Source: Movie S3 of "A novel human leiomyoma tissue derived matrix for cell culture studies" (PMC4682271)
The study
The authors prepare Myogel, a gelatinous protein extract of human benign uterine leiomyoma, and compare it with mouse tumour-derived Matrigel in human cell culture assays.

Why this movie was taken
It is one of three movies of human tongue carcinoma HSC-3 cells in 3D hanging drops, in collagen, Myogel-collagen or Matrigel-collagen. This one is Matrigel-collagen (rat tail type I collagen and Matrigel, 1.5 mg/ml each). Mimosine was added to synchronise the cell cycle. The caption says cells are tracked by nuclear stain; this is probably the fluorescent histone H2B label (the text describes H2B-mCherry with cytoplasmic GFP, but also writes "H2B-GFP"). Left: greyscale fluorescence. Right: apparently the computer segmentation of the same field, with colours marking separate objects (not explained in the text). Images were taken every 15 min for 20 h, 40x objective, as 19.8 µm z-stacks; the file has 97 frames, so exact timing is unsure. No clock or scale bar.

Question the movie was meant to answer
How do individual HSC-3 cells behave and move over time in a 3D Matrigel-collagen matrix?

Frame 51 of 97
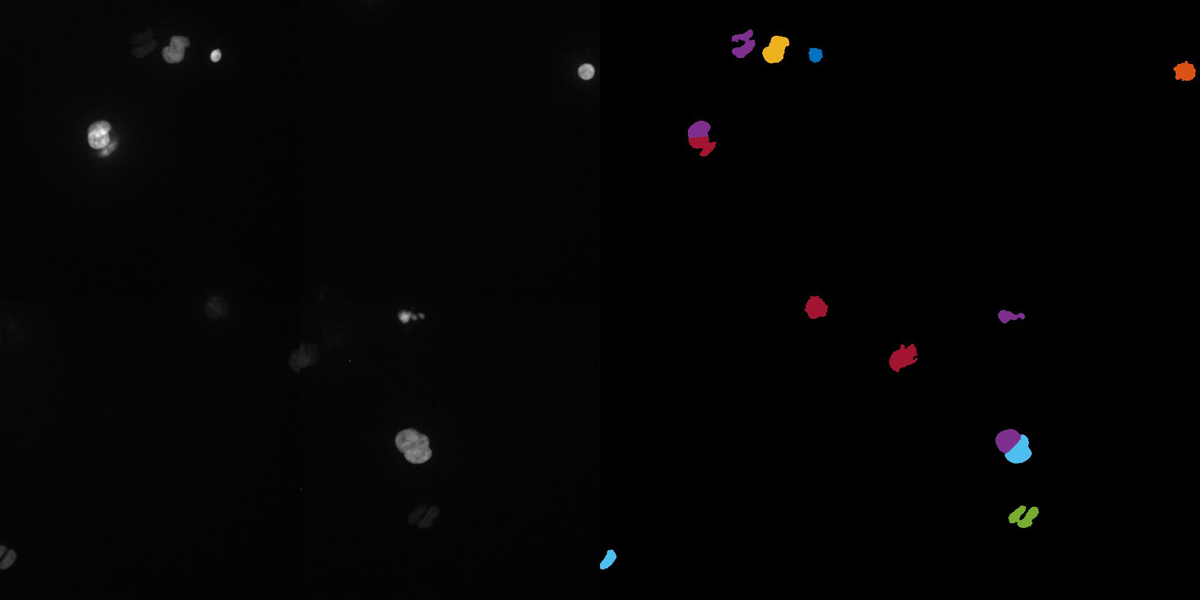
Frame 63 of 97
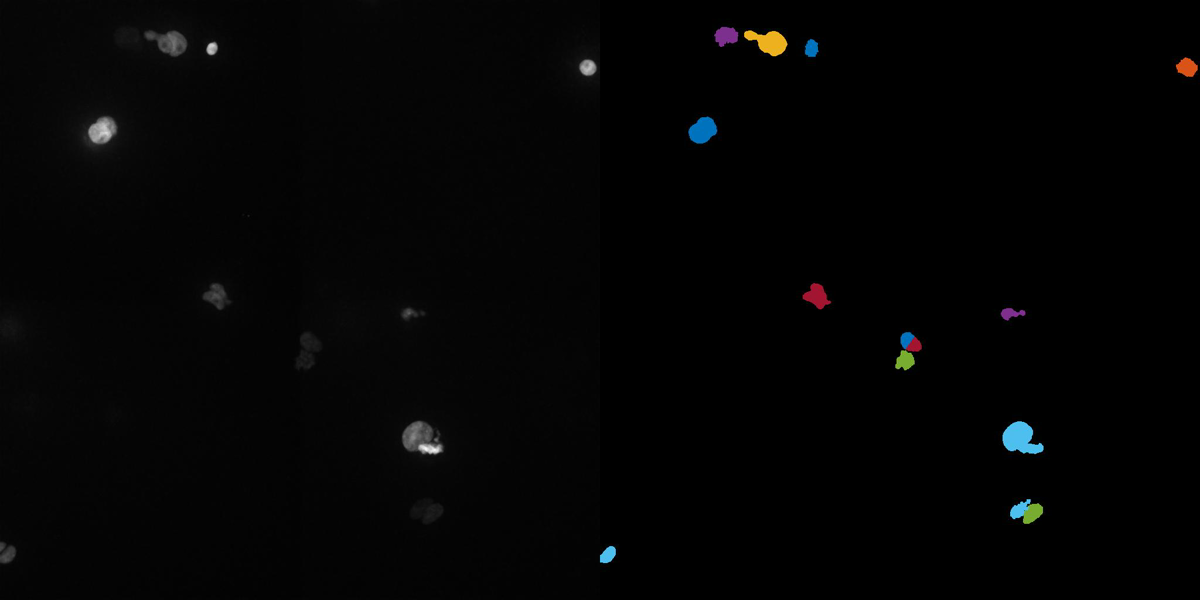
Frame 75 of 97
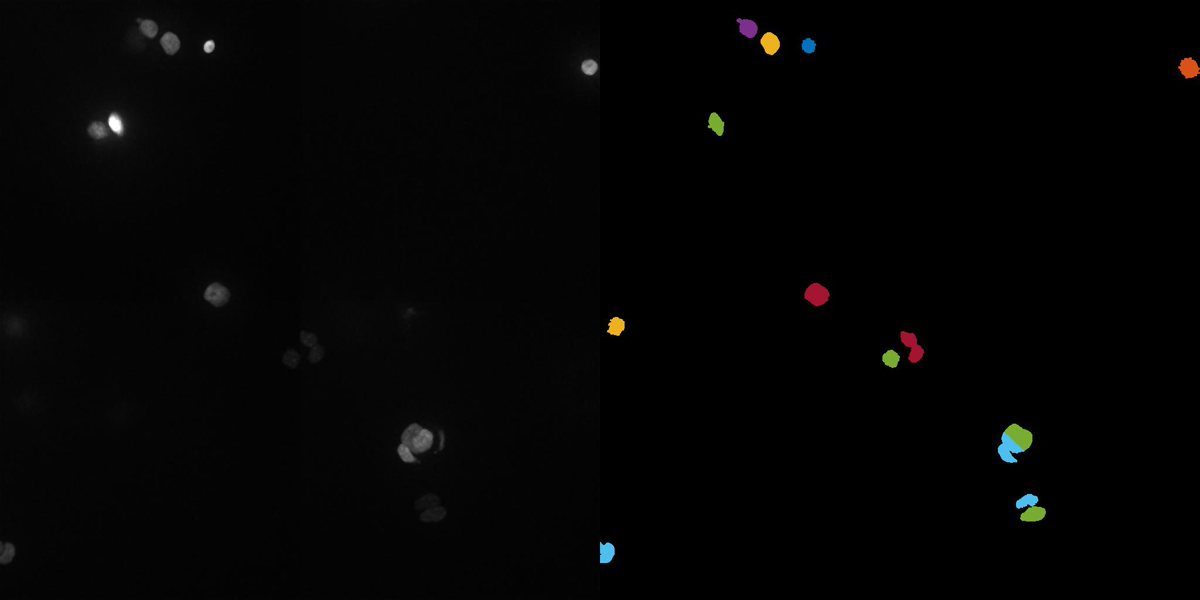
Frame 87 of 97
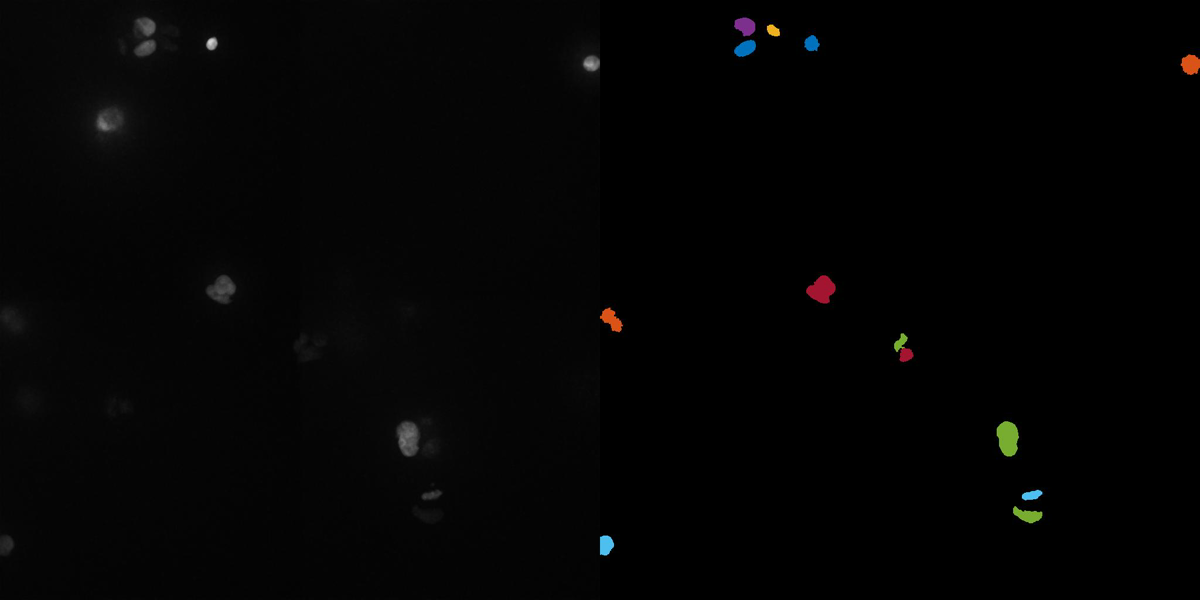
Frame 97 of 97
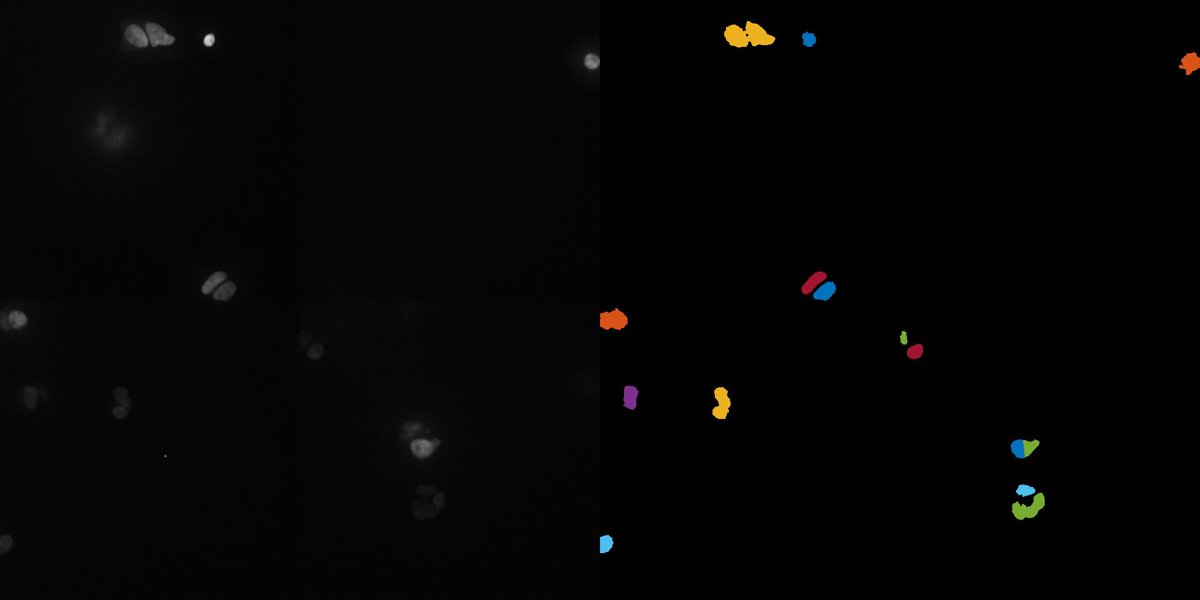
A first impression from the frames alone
Partner exchange: a pair splits, one nucleus joins the neighbouring pair, and its mate later follows. Seen: one bright upper nucleus shifts about a nuclear diameter onto the faint pair between frames 69 and 72, while its mate stays behind until about 86-87, when the groups merge. Inference: cohesion within pairs is breakable, and clusters may grow by capture as well as by division. This is the clearest independent movement in the field and could reflect attraction through adhesion, a shared matrix channel or aligned collagen.

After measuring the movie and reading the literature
Cancer cells swap places between neighbouring pairs
In one spot of a 3D gel, a cell from a bright pair of tongue-cancer cells pinched its nucleus through a narrow neck to join the dim pair beside it; its partner followed later, dim nuclei took the empty place, and then a bright nucleus moved back.

HSC-3 cells in this gel mostly stay in close pairs whose nuclei keep changing orientation. At the top of the field a bright pair sits beside a faint pair; their brightness differs several-fold, so their members can be told apart.

What cannot be tested comes first. There is no membrane label, matrix image or depth information, so contact, channels, adhesion and attraction are unknown. And this is one episode: of two adjoining bright-faint groups followed in the movie, only this one exchanged.

Seen: the two pairs drew closer, from a gap of about one nuclear diameter at frame 1 to well under half by frames 43-52. The bright pair then put out a nuclear tongue toward the faint pair at frame 63, withdrew it, and did so again at 67. Earlier small protrusions pointed elsewhere: 5 of 12 in all were aimed at the neighbour, but 3 of the 4 large ones were. Between frames 69 and 71 one nucleus crossed through a neck about half its width, moving the left share of bright signal from 0 to 0.42. Drift was at most 3 px per frame around then, against 25-30 px for the nucleus. The mate crossed at frames 86-87.

The first reader missed the sequel. As the mate left, faint nuclei took its place (frames 86-89), and by frame 94 a bright nucleus was back on that side. This is two-way exchange and not a simple merger. Just before, a thin rod of label at frame 83 was followed by one with about half its signal, and then by three faint pieces where there were two. I infer a division; bars of similar look in another group at frames 84-90 make that plausible, but signals are noisy. Whether it pushed the mate out is untested.

So pair cohesion broke in this group. Growth by capture is not shown, since the pairs were nearly touching and may already have been one loose cluster. Overlap in depth remains possible.

The full exchange was seen in neither other movie. A related joining event occurs in one group in collagen; in Myogel-collagen I saw only separation after a division.

The paper gives average speeds alone; its tracking did not model division, and its colour panel relabels the crossed nucleus as the faint pair. Position swapping in four-cell breast-cancer clusters is known in 2D, and single melanoma cells joining aggregates is known in 3D Matrigel. What is left is one clear 3D example of a known kind of behaviour.

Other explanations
(a) Overlap in projection only, cells at different depths: about 15%. The stack is 19.8 um deep, so separate layers are possible. It does not explain the lateral crossing or pinching, but it could mean the nuclei never truly joined.
(b) The pairs were already one loose cluster, so this is rearrangement and not capture: about 50%, compatible with the best explanation. For: gap only 6-10 px by f43-52, 2 px at f67-68. Against: ~21 px gap at f1.
(c) Division or fission of a bright nucleus produced the left one: about 5%. Against: two cleft nuclei at f49 and f55, no condensed plate seen in the bright lineage in frames viewed (all of f57-97, odd f1-55), no lasting signal change.
(d) Drift, slip or splice: <2%; though the neighbour moved 2.7-2.9 px at f68-69, the later crossing is ten times larger.
(e) Passive push by growth or gel flow: about 5%; gradual approach fits growth, but retracting tongues and return do not.
(f) Directed attraction: not testable from one event.

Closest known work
Nearest: PMC8491951 (opened; passages): MDA-MB-231 doublets rotate and four-cell clusters show quick pairwise position swapping. Same: four cohesive cancer cells trading places. Differs: 2D, different line, and in the passages read no crossing between two separated pairs.
PMC5338862 (opened; passages): single melanoma cells migrate to and join aggregates in 3D Matrigel. Same: growth by joining. Differs: no exchange of members in the passages read.
PMC10483614 (opened; passages): clusters in Matrigel merge through protrusions into heteroclonal aggregates, over weeks.
PMC4366230 (opened; passages): facilitator and probe cells pull large aggregates together after ~100 h.
PMC9376816 (abstract only): nuclei deform around obstacles.
Left as new: one recorded example, in 3D and in HSC-3, of two-way exchange between neighbouring pairs with a pinched nucleus. No new mechanism.

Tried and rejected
Thresholding faint signal right of x=162 failed because halo from bright nuclei gave area in most frames; I used local boxes and direct viewing. Faint-nucleus sums are noisy, so the 2:1 rod ratio is only supportive. Automatic isolation of faint nuclei failed at f80-85 beside bright ones. Aimed probing throughout the movie was rejected: before f58 the residual protrusions pointed elsewhere. My earlier statement that the gap was below one nuclear diameter from frame 1 was wrong; it was about one diameter (21 px) and closed later. Movie S2 as a repeat was rejected after frame-by-frame viewing. A random-motion simulation was not run: one event gives no useful rate.

